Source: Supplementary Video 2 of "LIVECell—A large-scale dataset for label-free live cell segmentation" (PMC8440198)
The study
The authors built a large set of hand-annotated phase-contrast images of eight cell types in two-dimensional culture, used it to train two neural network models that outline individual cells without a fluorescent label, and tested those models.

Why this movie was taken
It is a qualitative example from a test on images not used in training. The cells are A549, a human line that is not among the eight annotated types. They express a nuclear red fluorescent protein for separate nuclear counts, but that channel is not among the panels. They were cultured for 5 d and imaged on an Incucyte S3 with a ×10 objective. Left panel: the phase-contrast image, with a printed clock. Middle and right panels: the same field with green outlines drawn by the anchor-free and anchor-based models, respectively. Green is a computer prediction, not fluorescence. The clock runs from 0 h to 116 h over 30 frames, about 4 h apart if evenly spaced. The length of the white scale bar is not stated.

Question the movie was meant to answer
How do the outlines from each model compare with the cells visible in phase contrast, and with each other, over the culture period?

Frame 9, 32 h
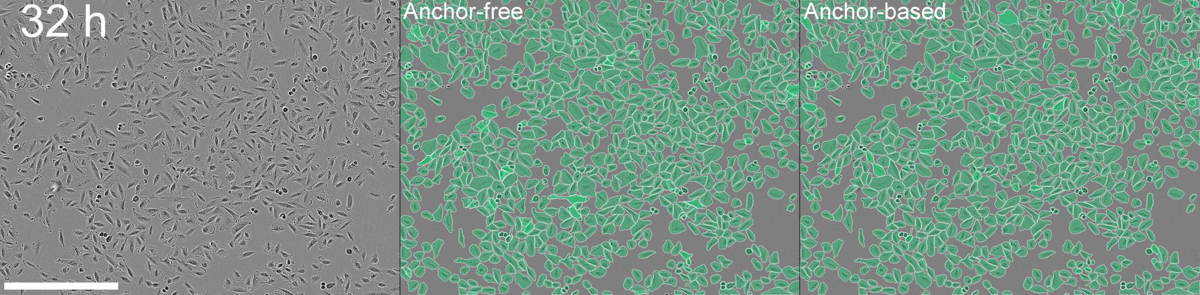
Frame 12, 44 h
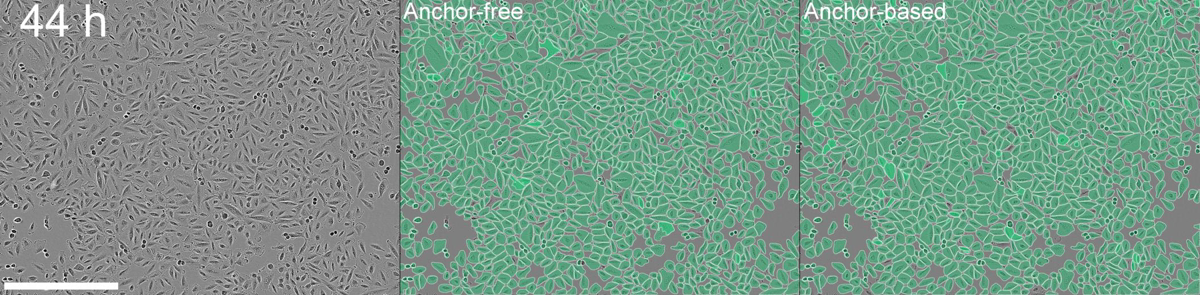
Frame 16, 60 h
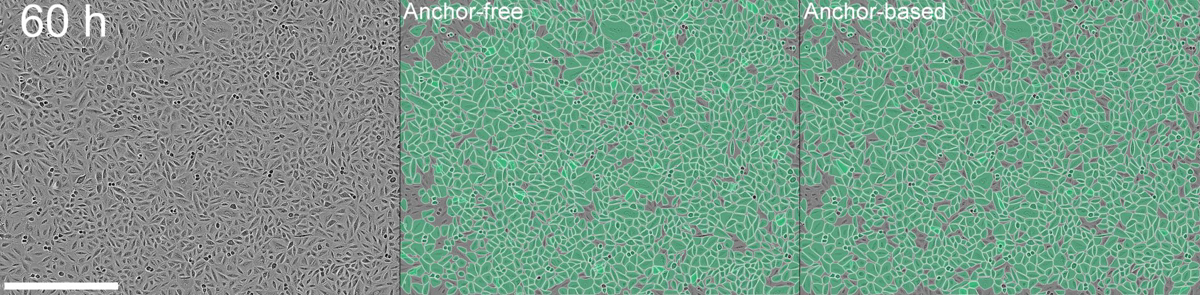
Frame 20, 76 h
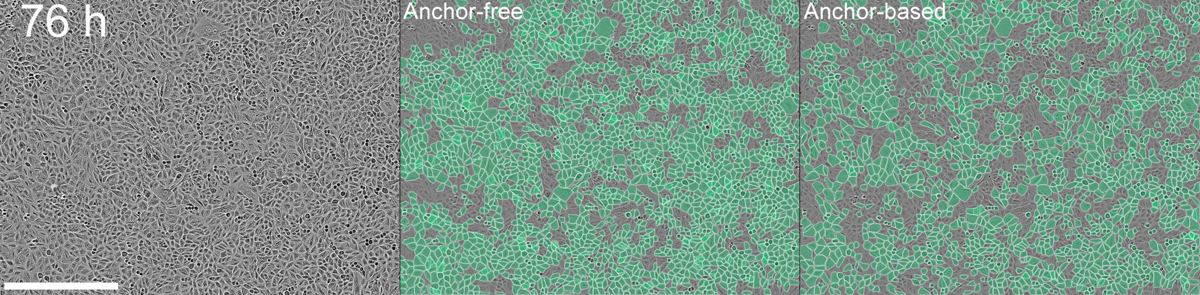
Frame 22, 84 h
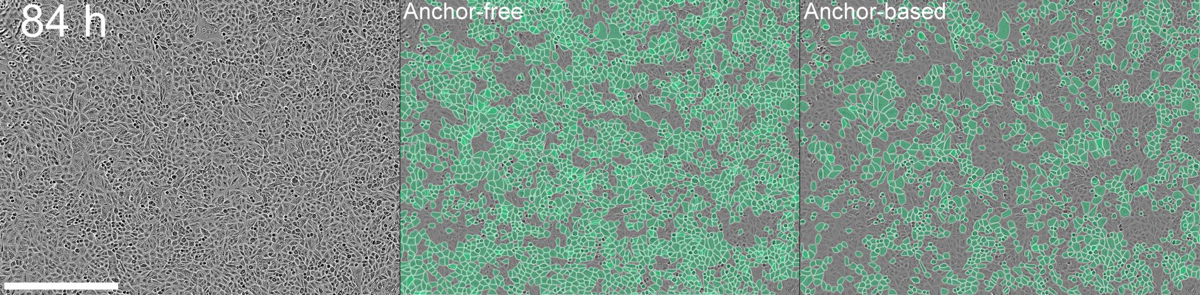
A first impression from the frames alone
A round object is outlined inside the very broad upper-left cell just before the cell's own outline is lost. Seen: at 52 h and again at 56 h the anchor-free model draws a small, bright, closed contour nested near the middle of the broad cell, around a compact round feature. At 60 h the broad cell has lost its anchor-free outline. The object is therefore not a one-frame detection, and the earlier notes do not describe it. Inference: it could be a cell lying on top, a cell enclosed by the broad cell (entosis or engulfment), a large vacuole, a prominent nucleus, or the broad cell starting to round or die. Established knowledge: cell-in-cell structures occur in epithelial cancer cultures, but a phase image alone cannot separate enclosed from overlying.

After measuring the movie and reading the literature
Small rounded body seen over a broad cell
In one very broad lung cancer cell, a small rounded body, most likely a shrunken neighbouring cell lying against it, is outlined separately by both programs for two frames and is then gone, while the broad cell persists although both programs stop outlining it.

The tests that would decide this, two nuclei at 52-56 h, a z-stack or fast tracking, cannot be run here, and the one nuclear count available does not show a second cell. What follows concerns one broad A549 cell.

The observation holds. At 52 and 56 h, 2 of 30 frames, both models draw a small contour inside a very broad, flat cell near the upper left edge. Beneath it is a real compact body with a nearly black core and bright halo. In large outlines from 12 to 76 h, 3 of 42 cell-frames held such a body, all of them this cell; the test is a lower bound.

The earlier frames add what the first reader missed. At 44 and 48 h a dark spindle already lies across the middle of the cell. At 52 h a bright bead sits on it with dark tails; at 56 h a bead and a dark fragment remain; at 60 h they are gone. The broad cell does not round or die: its flat granular body, with a ring-like nucleus, is visible at 60 and 64 h. Both models simply omit it. The "lost outline" is a prediction miss.

My reading, about 70%, is a separate cell lying on or under the broad cell that rounded or shrank and then went. Death, division, detachment and position above or below are untested. Bright rounded bodies are common in the field (permissive count), and by eye similar nested bodies occur in A172, although a stricter test there found 0 of 37 because it misses visible cases.

Evidence against deserves equal weight. Supplementary Fig. 8 is this field at 36 h and shows one nucleus in the broad cell. Supplementary Fig. 7 at 48 h shows one clear nucleus beside the spindle, where two cells predict two. Overlap or a dim host nucleus could explain this, but so could a central ridge of the host. The spindle was not tracked in from outside, and no departing body could be linked at 60 h.

Entosis is not excluded, but no vacuole, crescent nucleus or lingering corpse is visible. The nearest paper opened, PMC5624876, proves enclosure by electron microscopy and reports stages lasting many hours, with 4 of 13 inner cells exiting. Phase at about 4 µm per pixel cannot tell enclosed from overlying.

The source paper does not remark on the event in the passages read. It is an ordinary-looking overlap and nothing in it is established as new.

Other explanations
1. Host's own nucleus, central ridge or a bleb, about 12%. For: one nucleus at 36 h and one at 48 h at nearly the same field position; the spindle gains contrast in place from 40 to 48 h. Against: the bright bead is unlike a flat-cell nucleus and a ring-like nucleus is seen in phase at 60-64 h after the bead is gone. 2. Entosis or engulfment, about 6%. For: rounded body within the host contour. Against: compact for 2 frames only; no vacuole, crescent nucleus or corpse seen at 60-72 h; in MCF7 the stages last about 1, 7, 3, 3 and >24 h, though 4 of 13 inner cells exited (PMC5624876). No test of enclosure possible. 3. A floating body landing on the cell, about 6%: the prior spindle at the site speaks against, does not exclude. 4. Broad cell rounding or dying, about 2%: it remains flat at 60-64 h. 5. Rendering artefact, about 1%: raw phase shows the object and both models agree. Remaining 3%: other, such as a vacuole. Mitosis of the overlying cell is a sub-case of the main reading; the two-lobed look at 56 h fits, compact brightness in two frames 4 h apart is long for one normal division (established knowledge).

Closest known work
Nearest: PMC5624876 (passages opened), entosis in adherent A431 and MCF7. Same: rounded body within a host outline in phase. Differs: enclosure proven by electron microscopy and lasting many hours; here unproven and seen in 2 frames. Also PMC5505699 (passages opened), mitosis-driven entosis, a related rival; PMC6199859 (passages opened), staurosporine-induced flat giant A549 cells, relevant to the broad cell only; PMC11631529 (search opening only), overlapping labels are ubiquitous in biomedical images; PMC8440198 (source, passages opened), notes overlapping cells in SH-SY5Y. Left as new: nothing established, only one anecdotal sequence.

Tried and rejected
Debris centroid as a drift reference wandered by several pixels, so no fine motion is claimed. The overlay detector recovered the target in 4 of 4 model-frames, but most other hits in dense A549 frames are ordinary overlaps between neighbours, so no nesting rate is given. The broad-cell test recovered 3 of 4 and missed visible A172 cases, so its zeros carry little weight. Search for a departing body at 60 h: several bright bodies 20 or more pixels away, none linkable. Nuclei at 48 h could not separate host from spindle nucleus; the merge was unreadable; 72 h could not be assigned. Searches 31, 32 and 35 gave no A549 cell-in-cell match.

